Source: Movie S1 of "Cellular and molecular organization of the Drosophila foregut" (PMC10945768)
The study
The authors catalogue the cell types of the adult Drosophila foregut with single-cell RNA sequencing, reporter lines and microscopy. The central organ is the proventriculus (PV), between the esophagus and the midgut. It has three nested layers (outer wall, recurrent wall and central esophagus) and a surrounding sheath of visceral muscle. It has classically been described as a valve controlling entry into the intestine.

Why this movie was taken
To observe a live PV outside the body. One freshly dissected PV, cultured briefly in vitro, is filmed in a single grey-scale transmitted-light view, with no fluorescent marker visible. The wide PV body is at left and centre; the paper says the PV narrows towards the midgut, which here is to the right. Genotype, culture medium and any treatment are not stated for this movie. The printed clock runs from 0 to 22.36 s; about 448 distinct frames suggest roughly 0.05 s between images. No scale bar; the paper gives PV width as about 100 µm, falling to about 50 µm posteriorly.

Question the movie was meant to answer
Does the isolated PV move, and if so, which parts move, in what manner and with what timing?

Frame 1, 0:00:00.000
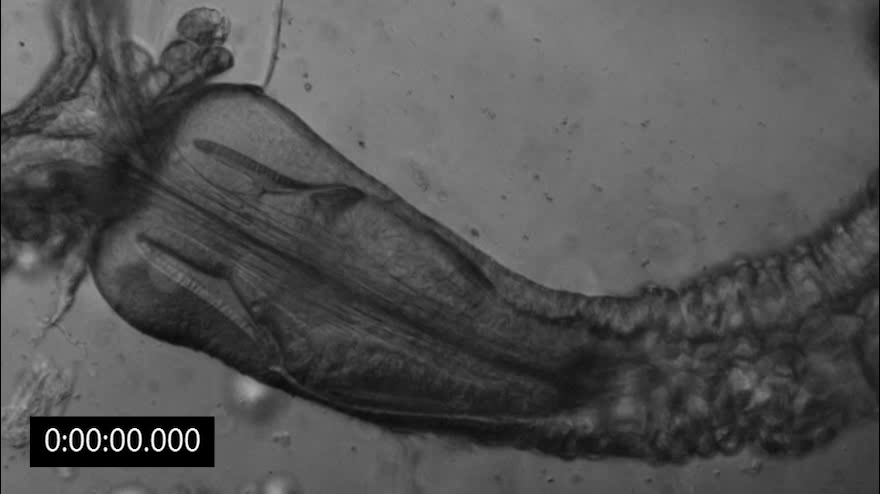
The proventriculus sits here as a valve between esophagus and midgut, built by folding the gut tube back on itself. The esophagus runs down its centre, turns outward as the recurrent wall and folds back again as the outer wall, with visceral muscle wrapped around the whole. From other work, the muscle is thought to gate food entry, while the epithelium secretes the peritrophic matrix, the chitin-rich sleeve that lines the midgut.

Without a label, contrast comes from tissue density and refraction, yet the nested plan shows: lengthwise striations mark the central esophagus and probably its folded lining and muscle, and paired slender, finely cross-striped bands on either side are probably folded epithelium of the inner layers cut in optical section. The organ tapers into a midgut whose wall bulges with large, cobbled cells. The round cells beside the esophageal entry may be garland nephrocytes.

Dissection has removed input from the brain, although local ganglia may remain attached. Any movement would therefore have to come from the muscle itself or from local nerves. The organ looks intact, with smooth outer contours and continuous layers, but one frame cannot tell whether its muscle is relaxed, tonically contracted or mid-cycle.

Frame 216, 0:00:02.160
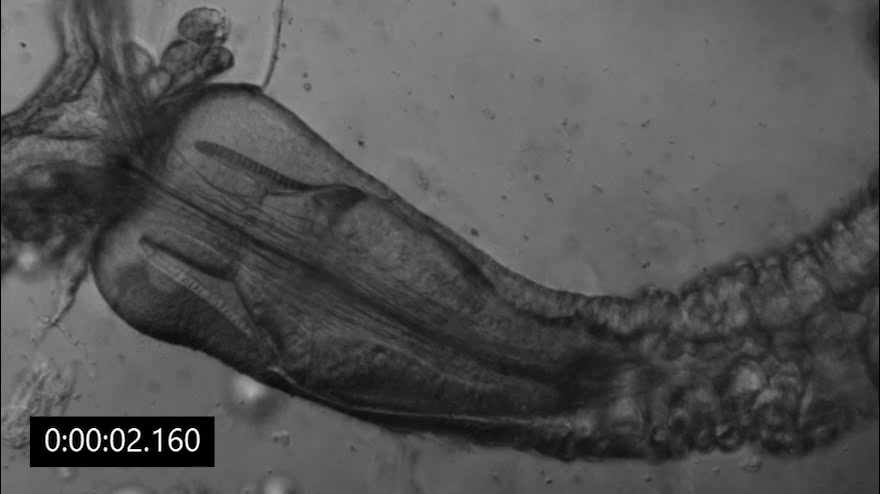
The proventriculus twitches twice in this interval, and its inner layers move while its outer wall hardly does. At about 0.3 s the central esophagus and both folds jump slightly less than a micrometre toward the midgut within roughly 0.15 s, then ease back and rest. At about 1.8 s they jump again, along with the tissue stalk at the esophageal entry. This time the fold beside the esophagus stays displaced to 2.16 s, and the kinked boundary running from it to the outer wall has drawn straighter, as if put under tension.

So fast an onset suits a muscle twitch better than slow elastic settling. Muscle along the esophagus or recurrent wall is probably shortening, and the straightened boundary suggests an added, longer pull on that fold. The midgut joins both twitches: its wall narrows by two to three micrometres just behind the organ while its cells shift away from it. A shared trigger, or a tug passed from one region to the other, would fit. Two twitches 1.5 s apart hint at a rhythm but cannot establish one.

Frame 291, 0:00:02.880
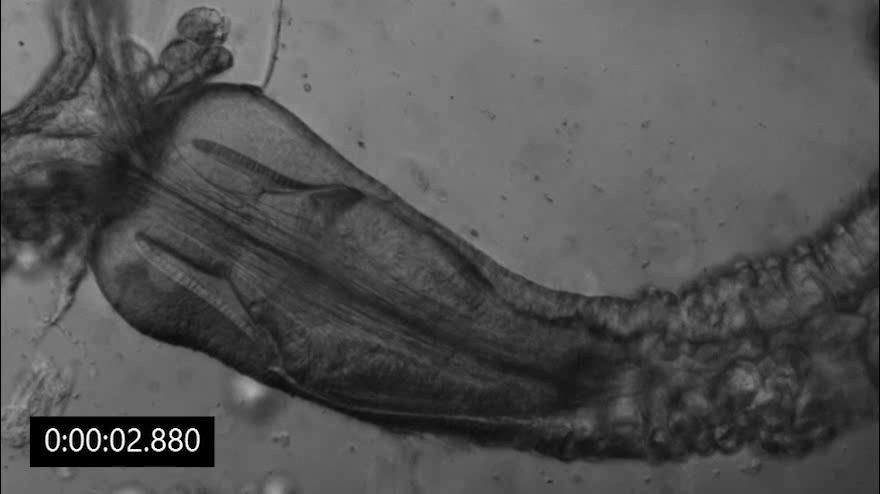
The proventriculus now lets its inner layers slide back, as expected if the muscle that pulled them is relaxing. The fold beside the central esophagus retreats about 1.3 µm toward the esophageal entry, going slightly past its earlier resting place by about 2.6 s and then nearly stopping. The opposite fold and the esophagus return by about as much, so the whole inner core recoils together. The boundary that had straightened slackens and bends again, and the esophageal striations regain their resting pattern, while the outer wall shifts by less than half a micrometre.

A shift and return within about a second supports a brief contraction rather than one-way settling after dissection. The recoil probably comes from elastic strain in the folded epithelium and its cuticle, although an opposing muscle could also pull the folds back.

The midgut relaxes later. Its cells stay displaced until about 2.5 s and only then drift back toward the proventriculus, and its wall is still fairly narrow at 2.88 s. The two regions therefore share the twitch but recover at different speeds.

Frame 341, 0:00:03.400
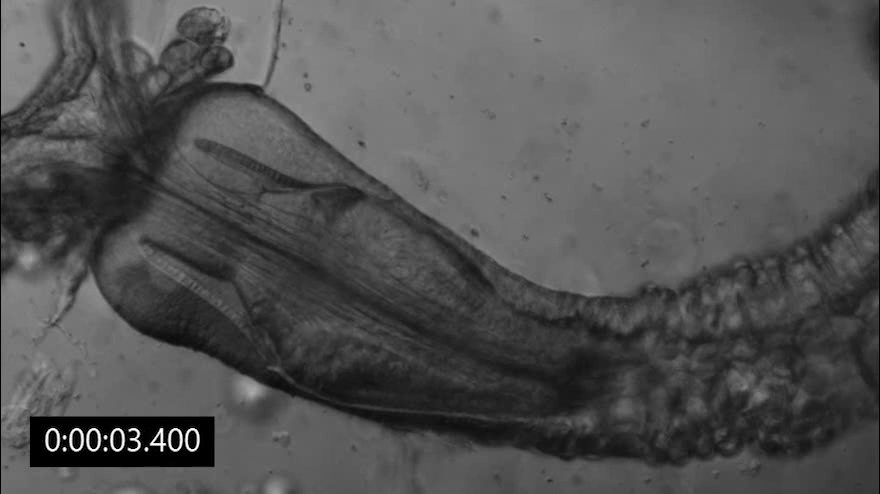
The proventriculus starts a slower, one-sided pull. The fold with the kinked boundary rests until about 3.1 s, then slides about 1.5 µm toward the midgut over 0.3 s, and its boundary straightens again. The epithelium just behind that boundary moves about 2 µm the other way, toward the esophageal entry. Tissue closing in from both ends places the shortening near this part of the fold, so muscle of the recurrent wall or sheath there is probably contracting. The opposite fold and the central esophagus move by less than half a micrometre, so this is not another twitch of the whole core.

The midgut is relaxing meanwhile. Its cells keep drifting back toward the proventriculus and its wall widens to its fullest by 3.4 s. A midgut contraction tugging the fold backward therefore does not explain this pull.

The inner layers seem able to move in two ways: a quick jump of the whole core and a slower contraction confined to one side. Either could be driven by the muscle's own excitability or by surviving local nerves.

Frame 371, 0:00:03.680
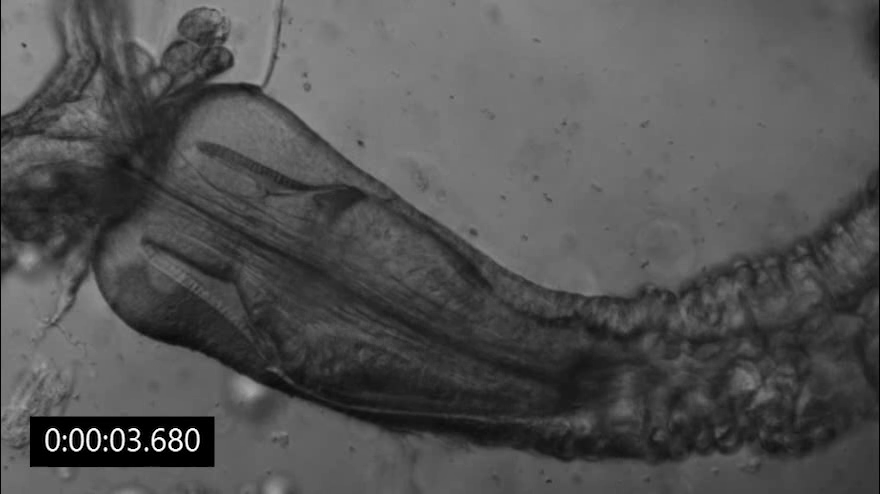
The proventriculus adds a third quick twitch on top of the one-sided pull. From about 3.4 s the opposite fold and the central esophagus, quiet until now, jump about 1.5 µm toward the midgut, and the tissue stalk at the esophageal entry slides in with them. The fold already being pulled gains only a few tenths of a micrometre, peaks near 3.5 s and holds, with its boundary fairly straight and the epithelium behind it still rumpled, as expected if that side remains contracted. The outer wall shifts far less.

The esophageal striations change as the core moves, gathering into one darker lengthwise line. The folded lining is probably being squeezed or rearranged as muscle contracts, although tissue moving through focus could deepen that line too.

The midgut twitches at nearly the same moment, its wall narrowing by about 1.6 µm and its cells shifting about 1.5 µm away from the proventriculus. The three twitches are now about 1.5 and 1.7 s apart, which begins to look like a shared beat, with the longer local pull superimposed.

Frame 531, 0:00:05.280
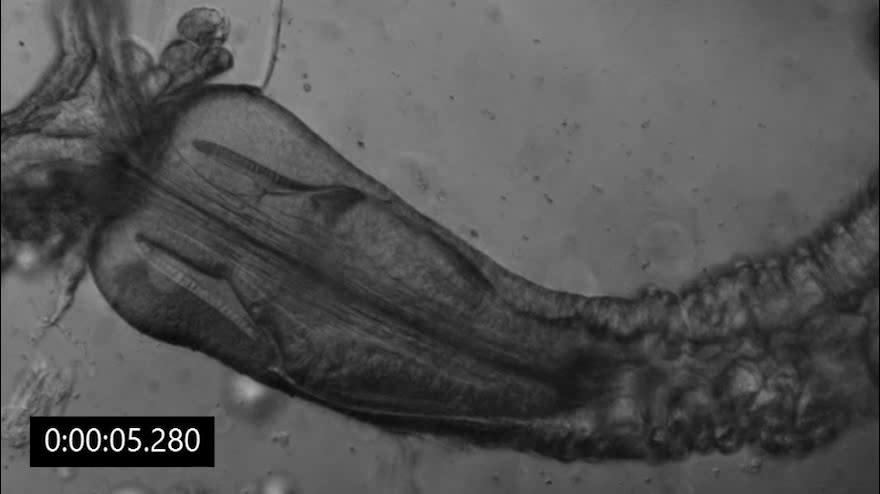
The proventriculus releases the pulled fold, then twitches again on time. By about 4.2 s the kinked fold has slid more than a micrometre back toward the esophageal entry, and its boundary bends again, fitting muscle relaxing and folded epithelium springing back. As it lets go, the opposite side shows a weaker contraction of its own: the epithelium behind that fold moves about 1 µm toward the esophagus by 4.2 s, and its dark wedge-shaped junction with the outer wall thins. The pull may therefore pass from one side of the circular fold to the other.

At about 4.8 s a fourth quick twitch carries both folds and the esophagus roughly 0.6–1 µm toward the midgut, and the wedge refills. By 5.28 s the core has fallen back and the esophageal striations are close to their resting pattern. The midgut narrows by nearly 2 µm with this twitch.

The beat came about 1.4 s after the last one, so twitches recur fairly regularly even though the larger one-sided pulls do not. The outer wall moves by only about half a micrometre.

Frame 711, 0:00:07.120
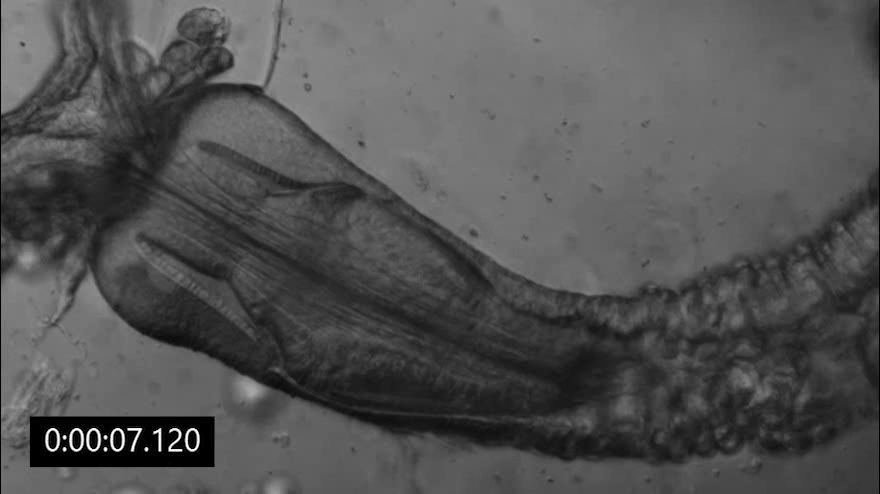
The proventriculus beats once, then makes a second kind of one-sided pull on its other side. At about 6.1 s, 1.3 s after the previous twitch, both folds and the esophagus jump 0.6–1 µm toward the midgut and fall back, while the midgut wall narrows by about 2 µm.

From about 6.6 s the fold opposite the kinked one takes over. Its tip slides a little over a micrometre toward the midgut by 7.0 s, while the epithelium behind it, with the outer wall alongside, moves toward the esophagus, by about 2 µm and just under 1 µm respectively. The dark wedge at its junction thins by about a quarter. The kinked fold barely moves. Converging tissue again points to local muscle shortening, and this time the contracting sector lies on the other side of the circular fold.

During this pull the midgut wall is mostly re-widening and its cells are drifting back, so a midgut tug does not explain it. Resting tissue has returned close to the same shape between movements, so this is not cumulative collapse after dissection.

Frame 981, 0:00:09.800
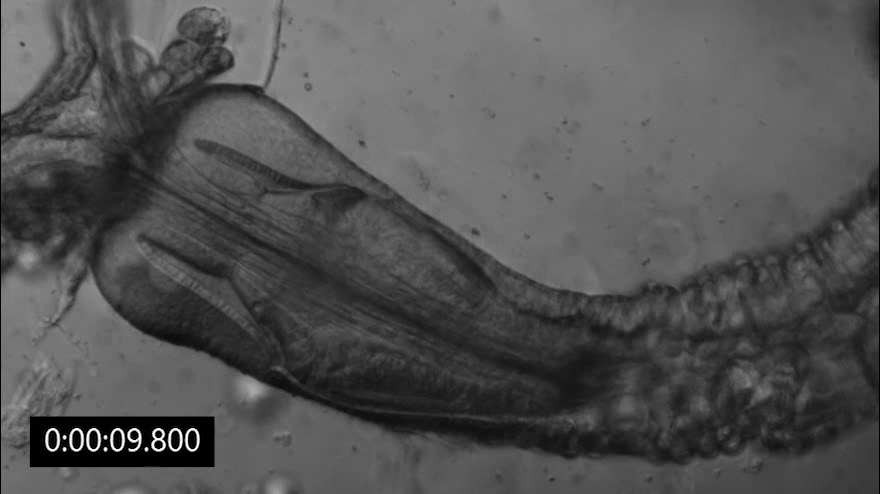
The proventriculus releases its one-sided pull gradually while the beat carries on through it. At about 7.4 s a twitch moves the whole core less than a micrometre toward the midgut while the opposite fold is still drawn back. The epithelium behind that fold then returns by about 7.6 s, and the fold tip recoils by about 8 s. Its wedge stays thin until the next twitch, at about 8.5 s, when it refills. The esophageal striations also stay altered through 7.56 s and recover only near 8.4 s, so local tension or rearranged tissue outlasts a single beat. Tissue shifted in depth could contribute to this.

The 8.5 s twitch is a clear one, with both folds and the esophagus jumping about a micrometre and falling back within half a second. The midgut wall narrows with both twitches, by a little over a micrometre each time.

The organ then rests to 9.80 s as the midgut slowly re-widens. Intervals between twitches so far run from about 1.2 to 1.7 s, fitting a pacemaker, muscular or nervous, that is regular but not strict.

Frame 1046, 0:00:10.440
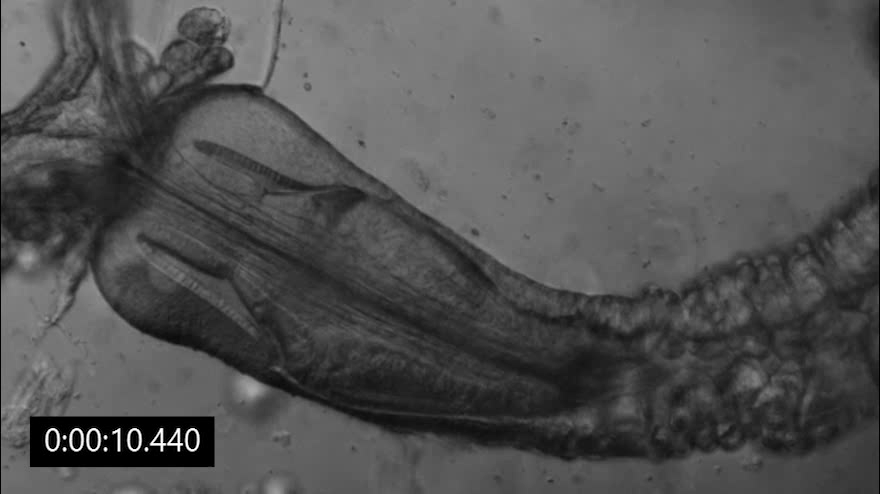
The proventriculus makes another of its quick twitches, with no one-sided pull. At about 10.0–10.2 s the esophagus and both fold tips jump between half a micrometre and one micrometre toward the midgut, then return most of the way by 10.44 s. The esophageal striations straighten briefly near the entry, and the pattern is already relaxing by 10.44 s. Muscle around or along the esophagus is probably tensing for a moment, although tissue shifting through focus could contribute. The boundaries of both folds keep their resting bend, and the outer wall shifts only slightly.

The midgut follows by roughly a tenth of a second. Its wall is at its widest until about 10.1 s, then narrows by more than 2 µm as its cells move about 2 µm away from the proventriculus, one of the larger midgut contractions so far. In this beat the proventriculus leads, as expected if excitation or tension passes backward along the gut.

The gap since the previous twitch is about 1.5 s, within the range already seen, so this is part of the same beat rather than a new movement.

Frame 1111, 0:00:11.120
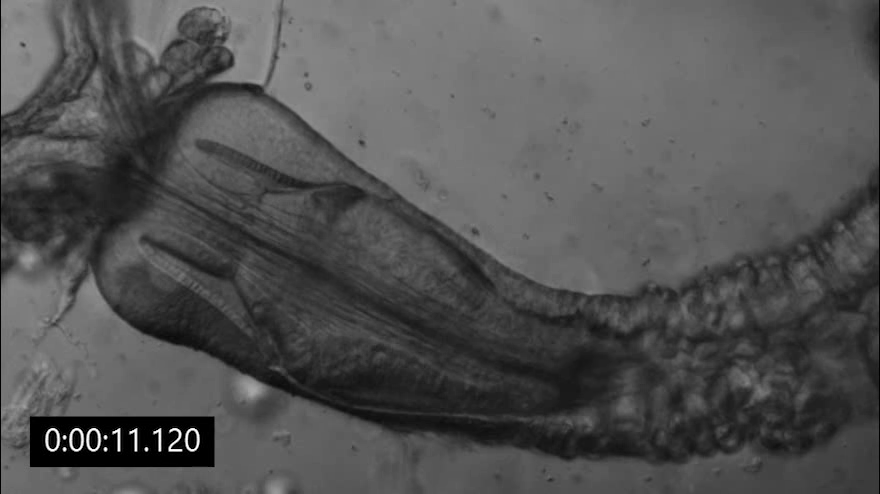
The proventriculus starts another slow pull on the fold with the kinked boundary. From about 10.9 s its tip slides roughly a micrometre toward the midgut by 11.12 s, and the boundary to the outer wall draws straighter, as in the earlier pulls on this side. The opposite fold and the esophagus move less than half as far. Muscle near this side of the fold is probably shortening, about four seconds after the pull on the other side began, so contractions of this kind come at uneven gaps and alternate sides.

Before it, the core finishes recoiling from the 10.1 s twitch and the esophageal striations return close to rest.

The midgut again does the opposite of contracting while the fold is pulled. Its cells drift back toward the proventriculus by more than 2 µm after about 10.5 s, and its wall widens. As with the earlier slow pulls, a tug from the midgut does not explain this one, and the pull has begun before the next twitch of the core.

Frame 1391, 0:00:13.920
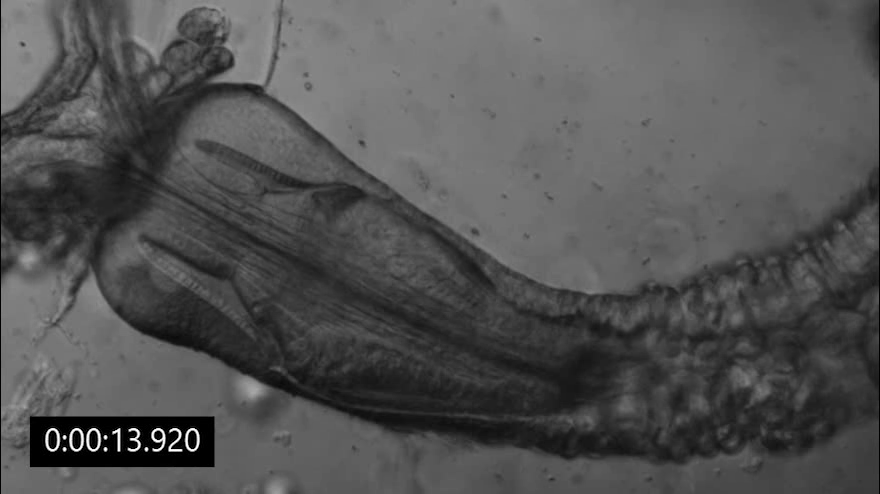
The proventriculus makes one of its stronger one-sided pulls in this interval, between two ordinary twitches' worth of rest. The pull already under way eases after 11.2 s, and a twitch at about 11.4 s carries the core a little farther before it settles. The organ then rests from roughly 11.8 to 12.6 s.

From about 12.65 s the kinked fold is pulled again. Its tip moves more than a micrometre toward the midgut by 13.0 s, its boundary straightens, and the epithelium behind it is drawn about 2 µm toward the esophagus and rumples. The next twitch, at about 12.9 s, lands on top of this and moves the opposite fold and the esophagus by about a micrometre. The fold stays contracted for roughly half a second, then relaxes slowly and is still displaced at 13.92 s.

The midgut is at its widest just before 12.9 s, then narrows by nearly 3 µm. The slow pull starts about 0.2 s ahead of that narrowing, so local muscle of the fold probably acts first, while the twitch is shared with the midgut.

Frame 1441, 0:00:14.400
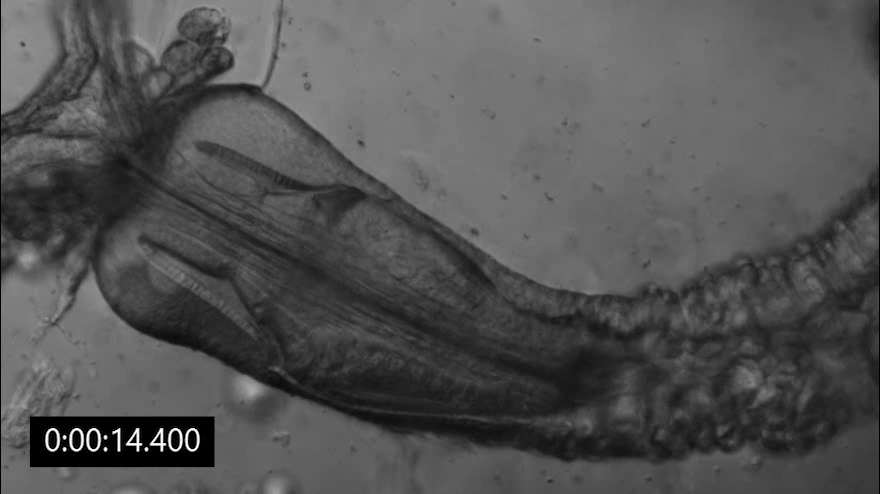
The proventriculus twitches once more, on schedule, about 1.4 s after the last beat. At about 14.2 s the central esophagus and the opposite fold jump a little over half a micrometre toward the midgut. The inner end of the kinked fold moves about as far, but its tip, which had not fully recoiled from the strong pull before, hardly advances. The striations near the esophageal entry gather briefly into a straighter, darker line by 14.32–14.40 s, as they do in other twitches. Muscle around or along the esophagus is probably tensing and drawing the folded lining together, although tissue moving through focus could deepen that line.

The midgut takes part at almost the same time, its wall narrowing by about 1.5 µm by 14.40 s and its cells shifting away from the proventriculus, with neither region clearly leading. The boundary of the kinked fold keeps its bend and no one-sided pull appears. The beat can therefore run without the larger, slower contraction.

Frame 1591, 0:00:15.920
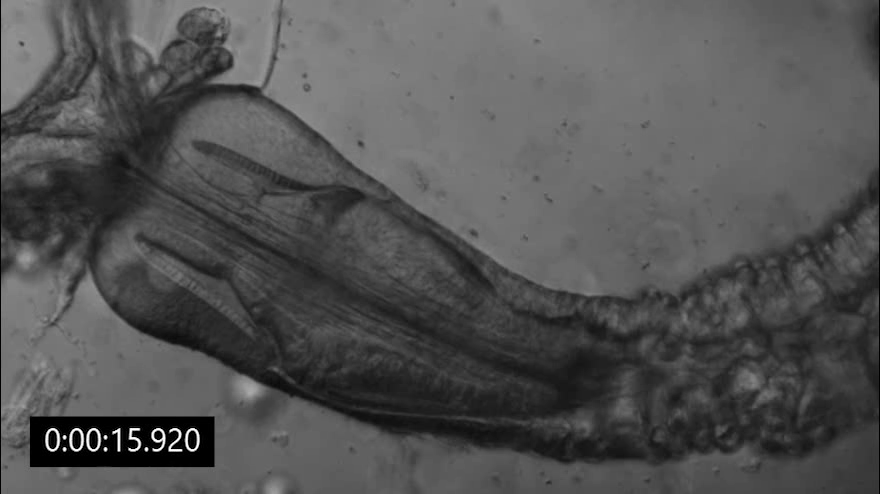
The proventriculus beats once, late in this interval, and then recoils past its resting position. The core first settles from the previous twitch and stays quiet for about a second. At about 15.5 s, 1.3 s after the last beat, the folds and esophagus jump roughly half a micrometre toward the midgut, and the esophageal striations change briefly with them. By 15.92 s both fold tips have swung back toward the esophageal entry, beyond where they rested, and the junction of the kinked fold stays bent.

The anterior outer wall slips the same way after the twitch, by half a micrometre to just under one. Either the esophagus and its attached tissue draw the front end forward, or the organ lengthens slightly as muscle relaxes.

The midgut follows the same cycle. Its wall widens to its fullest by about 15.4 s, then narrows by nearly 3 µm around the twitch and is still narrow at 15.92 s. No one-sided pull occurs, so a strong midgut contraction does not by itself drag a fold into the longer contraction.

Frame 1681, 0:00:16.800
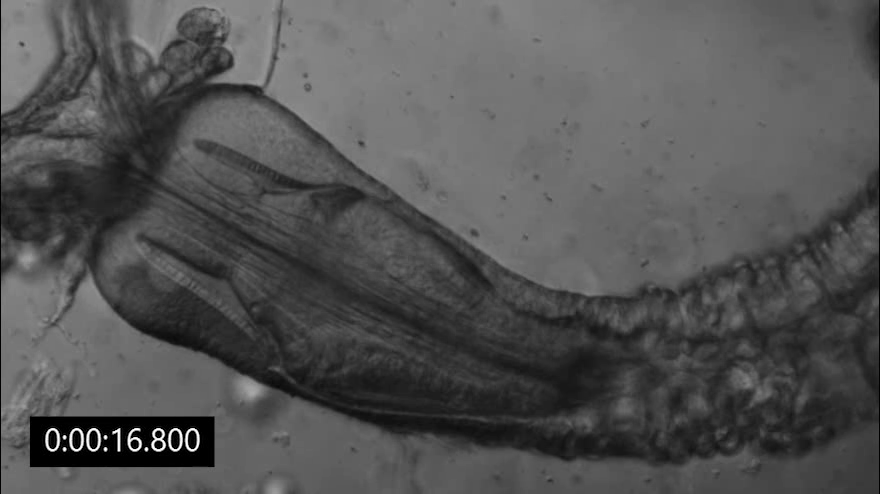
The proventriculus spends this interval between beats, and its folds recover from the recoil just before. Both fold tips reach their farthest point toward the esophageal entry near 16.1 s, then drift back toward the midgut by about half a micrometre over 0.7 s, while their junctions with the outer wall stay bent. The slide is slow and both sides share it, so it is probably elastic resettling rather than a twitch. The esophageal striations keep their resting pattern, which fits low muscle tension.

The midgut is relaxing over the same period. Its wall re-widens by about 2 µm from its narrowed state and its cells drift back about 1.7 µm toward the proventriculus. This is the recovery half of the cycle it shares with the proventriculus rather than a separate midgut contraction.

No new twitch has started by 16.80 s, about 1.3 s after the last, and the last one-sided pull began about four seconds ago.

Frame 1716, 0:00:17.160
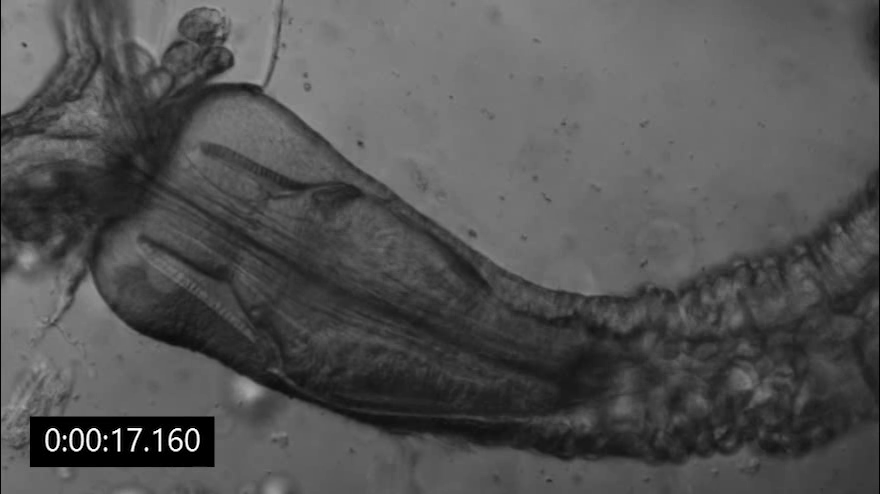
The proventriculus makes the strongest pull so far, mainly on the side opposite the kinked fold. That fold's tip slides about 2 µm toward the midgut by 17.16 s, building gradually and then faster after about 17.0 s, when the next twitch is due. The epithelium behind it moves about 2 µm the other way, and the outer wall alongside is drawn in by about a micrometre, so the organ is shortening locally there. The dark wedge at its junction thins. The kinked fold advances by less than half a micrometre, but its boundary smooths into a straighter line.

The central esophagus slides in by nearly 2 µm and its striations change strongly, and the tissue stalk at the entry is drawn in by more than a micrometre. This combination suggests a one-sided contraction and a twitch of the core acting together.

The midgut does little meanwhile, with its wall wide and only starting to narrow, so the pull comes from within the proventriculus. Both sides have now taken turns at leading such pulls, as expected if muscle contracts in sectors around the fold.

